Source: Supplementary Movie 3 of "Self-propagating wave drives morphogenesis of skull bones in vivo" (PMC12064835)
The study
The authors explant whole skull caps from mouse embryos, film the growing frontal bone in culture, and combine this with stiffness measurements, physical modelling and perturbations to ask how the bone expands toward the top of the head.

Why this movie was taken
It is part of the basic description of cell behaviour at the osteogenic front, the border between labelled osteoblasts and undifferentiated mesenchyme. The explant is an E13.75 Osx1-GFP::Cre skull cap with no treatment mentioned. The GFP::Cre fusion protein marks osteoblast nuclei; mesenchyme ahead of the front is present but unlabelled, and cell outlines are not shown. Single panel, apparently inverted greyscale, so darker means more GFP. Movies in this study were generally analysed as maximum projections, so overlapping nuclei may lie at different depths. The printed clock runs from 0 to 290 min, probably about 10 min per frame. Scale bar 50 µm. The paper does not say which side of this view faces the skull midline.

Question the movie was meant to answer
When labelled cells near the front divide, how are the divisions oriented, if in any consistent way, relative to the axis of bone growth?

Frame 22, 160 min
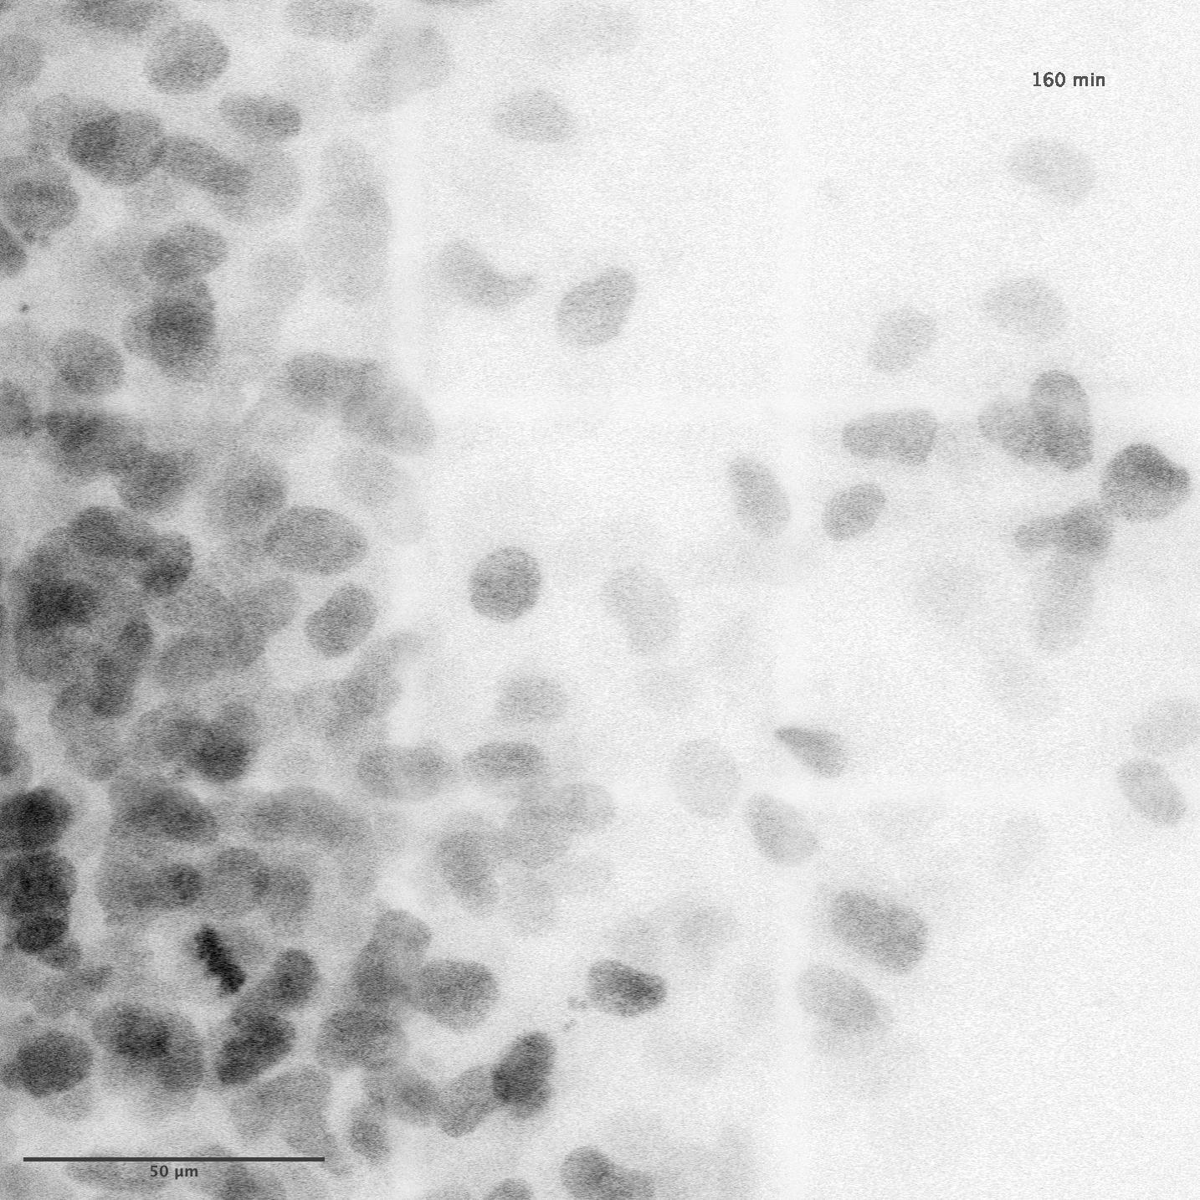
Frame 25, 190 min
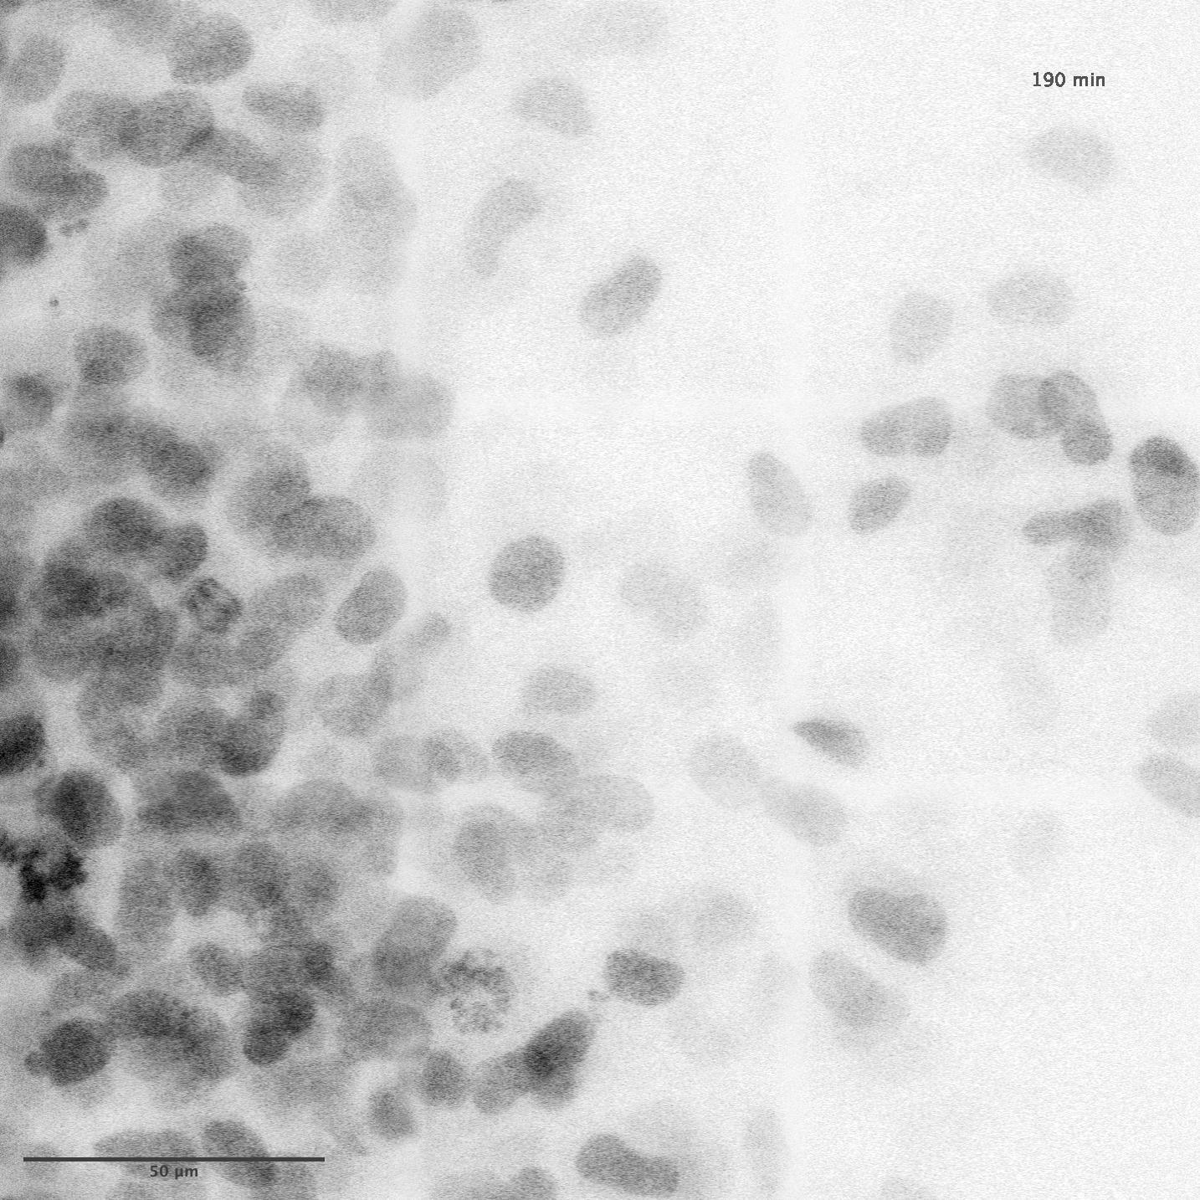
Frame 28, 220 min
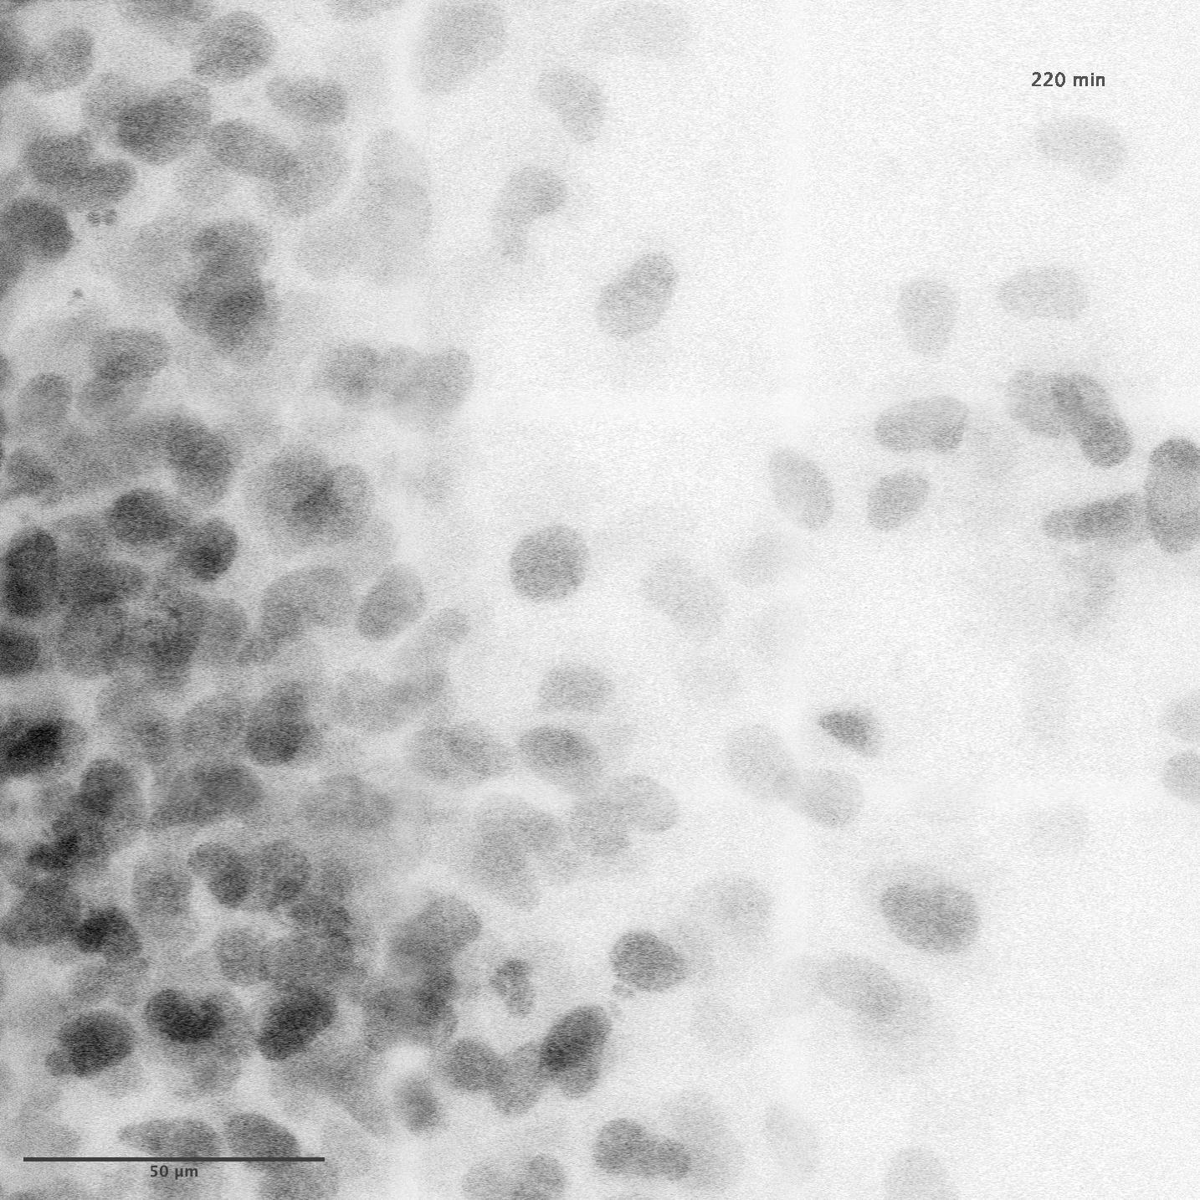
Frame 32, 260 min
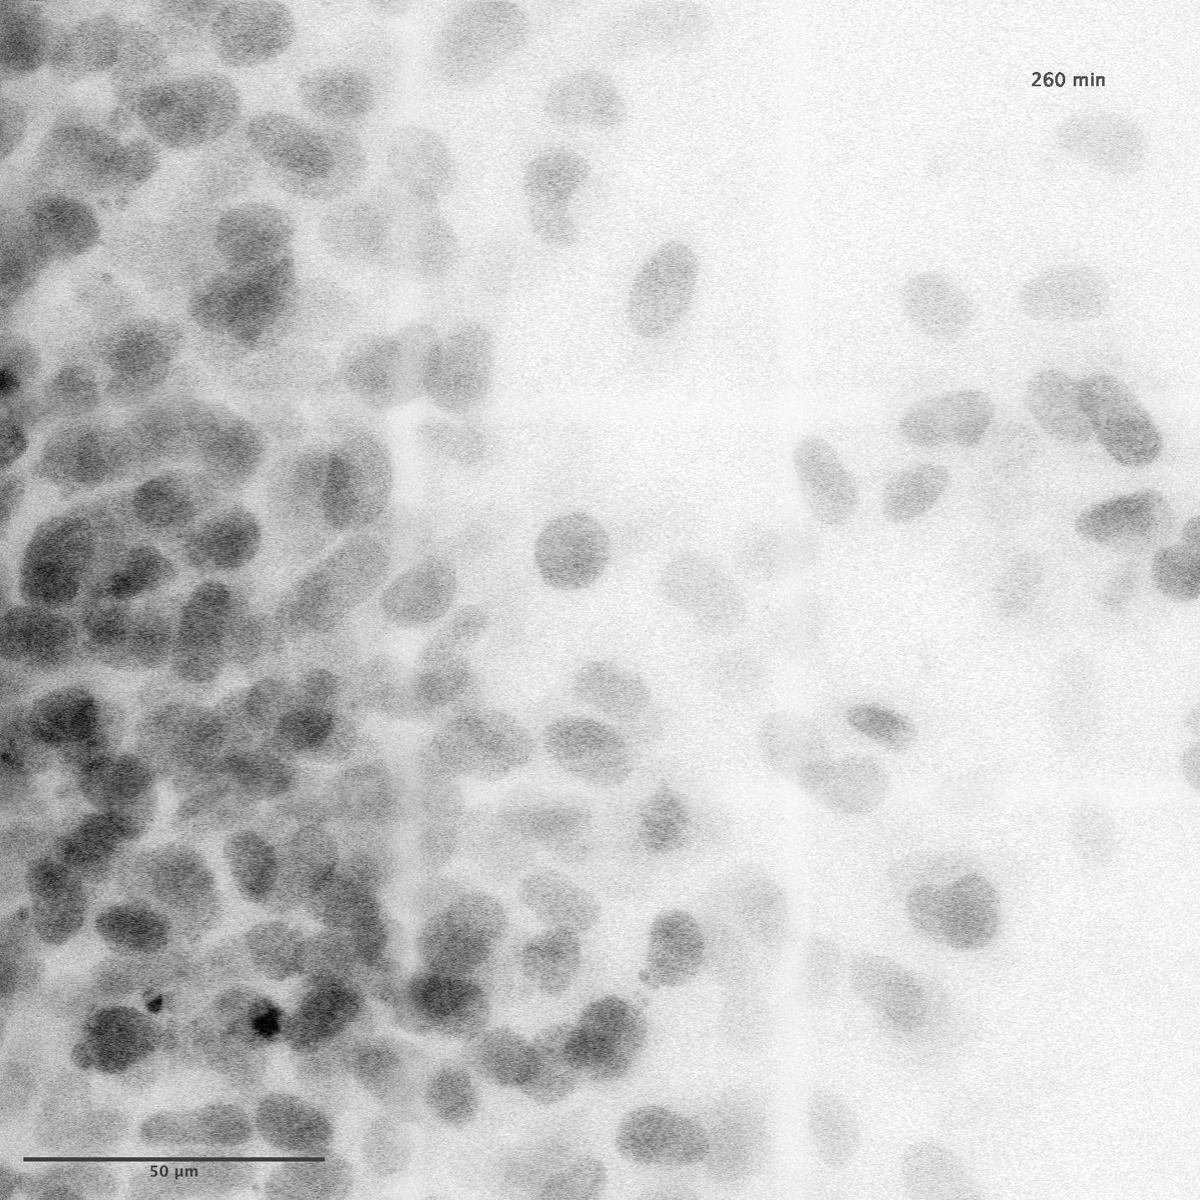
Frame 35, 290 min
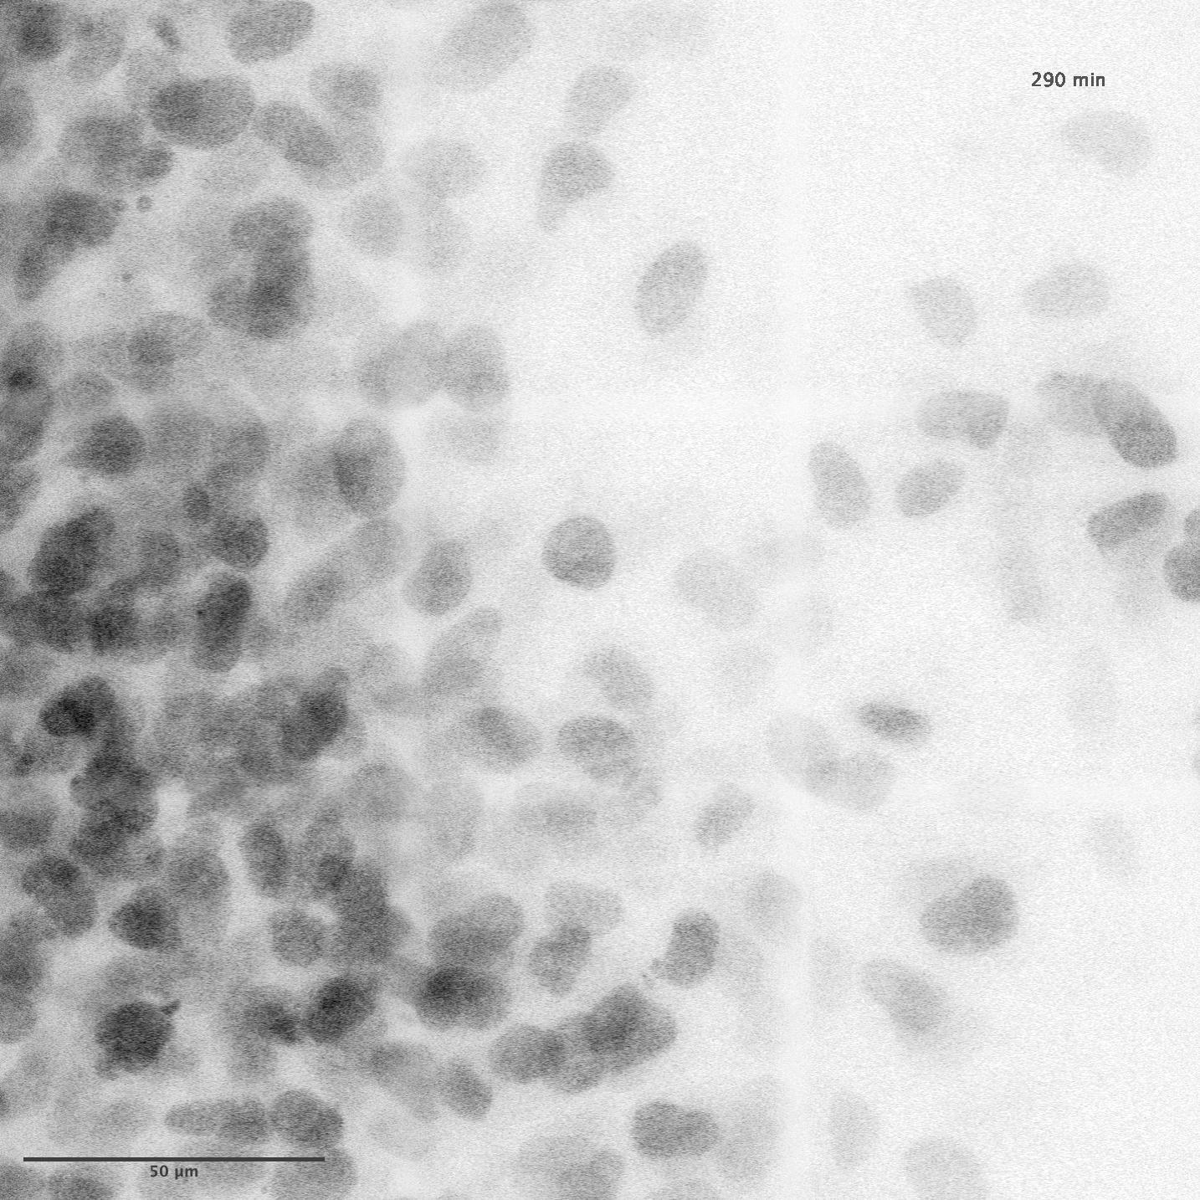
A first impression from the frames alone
Unequal chromatin split that ends in compaction: abnormal mitosis or apoptosis without preceding mitosis. Seen: a dark oval nucleus becomes U-shaped at 220 min. At 230 min it is a thin crescent-shaped bar beside a larger dark mass, which overlaps a paler round profile. The two unequal bodies move apart to roughly 19 µm while shrinking into very dense clumps (240-260 min). The large clump then loses contrast and the small one persists against another nucleus. The background does not explain this. Inference: the bar-like piece and the travel distance resemble anaphase, so a missegregating division could have led to death. Ordinary apoptosis would also give dense unequal pieces, but an early bar is less typical of it. The dark mass inside a pale profile could also be debris already overlapping or inside a neighbour.

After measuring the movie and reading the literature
A dying bone cell beside a dividing one
In one filmed case, a labelled bone-forming cell's nucleus broke into two unequal dense lumps that later faded, most likely ordinary cell death, while a different cell between the lumps was dividing.

This is one event, and the tests that would settle it (death marker, membrane and spindle labels, z-stack, faster sampling) cannot be run on the released movie.

The pixels confirm what was described. In the dense labelled region a smooth oval nucleus becomes U-shaped at 220 min and one frame later is replaced by a crescent and a larger mass. The small piece shrinks from 13 to 4 µm². The large one shrinks from 32 to 20 µm² by 260 min, then appears to fade, although its outline merges with another nucleus from about 270 min.

Was this a failed division? The evidence leans against it. Control divisions show speckled chromatin and a plate over at least two frames, about 20-40 min to anaphase (Fig. S3B). Neither stage is seen here, and the smooth U became two pieces within 10 min. The pieces differ 3- to 9-fold in signal, outside all eight anaphase pairs measured (maximum 1.9). Three points pull the other way: the crescent is the size of an anaphase plate; the texture test overlaps between prophase and interphase; and the contrast of the pieces only narrowly exceeds real mitoses.

The travel distance, the other argument for anaphase, has a simpler setting. Separation ran 8.8, 10.1, 7.9, then 18.8 µm: the pieces came closer before jumping apart. Around then a pale cell between them was entering mitosis, with a plate at 270 min and separating chromatin at 280 min. The authors marked this division in the end frame, and no line joins the dense pieces. The first reader missed this second cell. That its rounding moved the fragments is inferred from timing and position alone.

The best explanation is ordinary apoptosis of one interphase osteoblast, about 80%. Of the first reader's alternatives, apoptosis without preceding mitosis is favoured over abnormal mitosis (about 10%), but not proved. Overlapping source nuclei remain at about 9%. Engulfment of the large fragment is undecidable.

The unequal split recurs in 0 of 3 other movies, of which only Movie 4 is a fair test. Movie 4 shows one small ring-like shrinking body that may be another death. Debris dots are present from the first frame here.

The paper mentions cell death only in its model. Osteoblast apoptosis in frontal bone is known (PMC3607600), so what remains is one live example at an earlier age. Dense fragments lying across a dividing cell could mislead division scoring; in this case the authors' line fits the correct cell.

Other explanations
1. Missegregating mitosis followed by death (about 10%). For: first piece is bar-shaped and plate sized (7.2 x 2.5 µm; controls mostly 6-7 x 2.3-3.6 µm); the shortest control division takes only about 20 min from speckled chromatin to anaphase, and texture cannot rule out an early or aberrant entry. Against: no plate, 3-9 fold inequality, non-monotonic separation, no re-expansion of the small piece.
2. Pieces from two overlapping nuclei (about 9%). For: nuclei overlap here from 140 min in projection. Against: the crescent takes the place of the left arm of the U; summed signal roughly matches the parent nucleus.
3. Debris inside a neighbour or phagocyte after 230 min (about 30%, in addition to any origin above). For: the large mass overlaps a pale round profile. Against: an intact dark nucleus precedes it, and projection overlap explains the rest.
4. Imaging artefact (under 1%): neighbours are unchanged in the same frames.
5. Cause of death, such as laser or explant stress: cannot be told. Debris dots exist from 0 min, so some debris precedes imaging.

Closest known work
Nearest: PMC3607600 (opened): apoptosis of frontal and parietal osteoblasts, by caspase-3 assay in cells from E17.5 and TUNEL in sections at P7 and P30. Same lineage and process; differs in age and in having no live nuclear sequence. What is left as new is one live example at E13.75, without a death marker.
PMC8085119 (opened): mouse blastocyst pyknotic and karyorrhectic nuclei, more than 20% of apoptotic cells engulfed. Same nuclear appearance; different tissue.
PMC7612538 (opened): live tracking of fragmenting corpses in fly embryos with a caspase reporter; different organism and phagocytes.
PMC6695441 and PMC5505699 (abstracts only): non-professional phagocytosis and mitosis-driven entosis; leads only.
No hit described an osteoblast death filmed in a skull-cap explant or fragments displaced by a mitotic neighbour; the search was limited.

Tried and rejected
Anaphase reading against eight control pairs: not supported, on signal ratio and non-monotonic separation. Prophase texture: weak and non-discriminating; the bright control scores higher, but one mitotic-entry frame and all dim ones do not. Author-marked division as the dense pieces themselves: rejected, the line belongs to the pale cell. My first timing figure of 30-40 min for normal divisions was too narrow: others in the movie take about 20-30 min. Two surveys of other movies were dominated by timestamps and edges and redone with masks. Debris dots elsewhere are real, but no dying nucleus was caught at their origin.

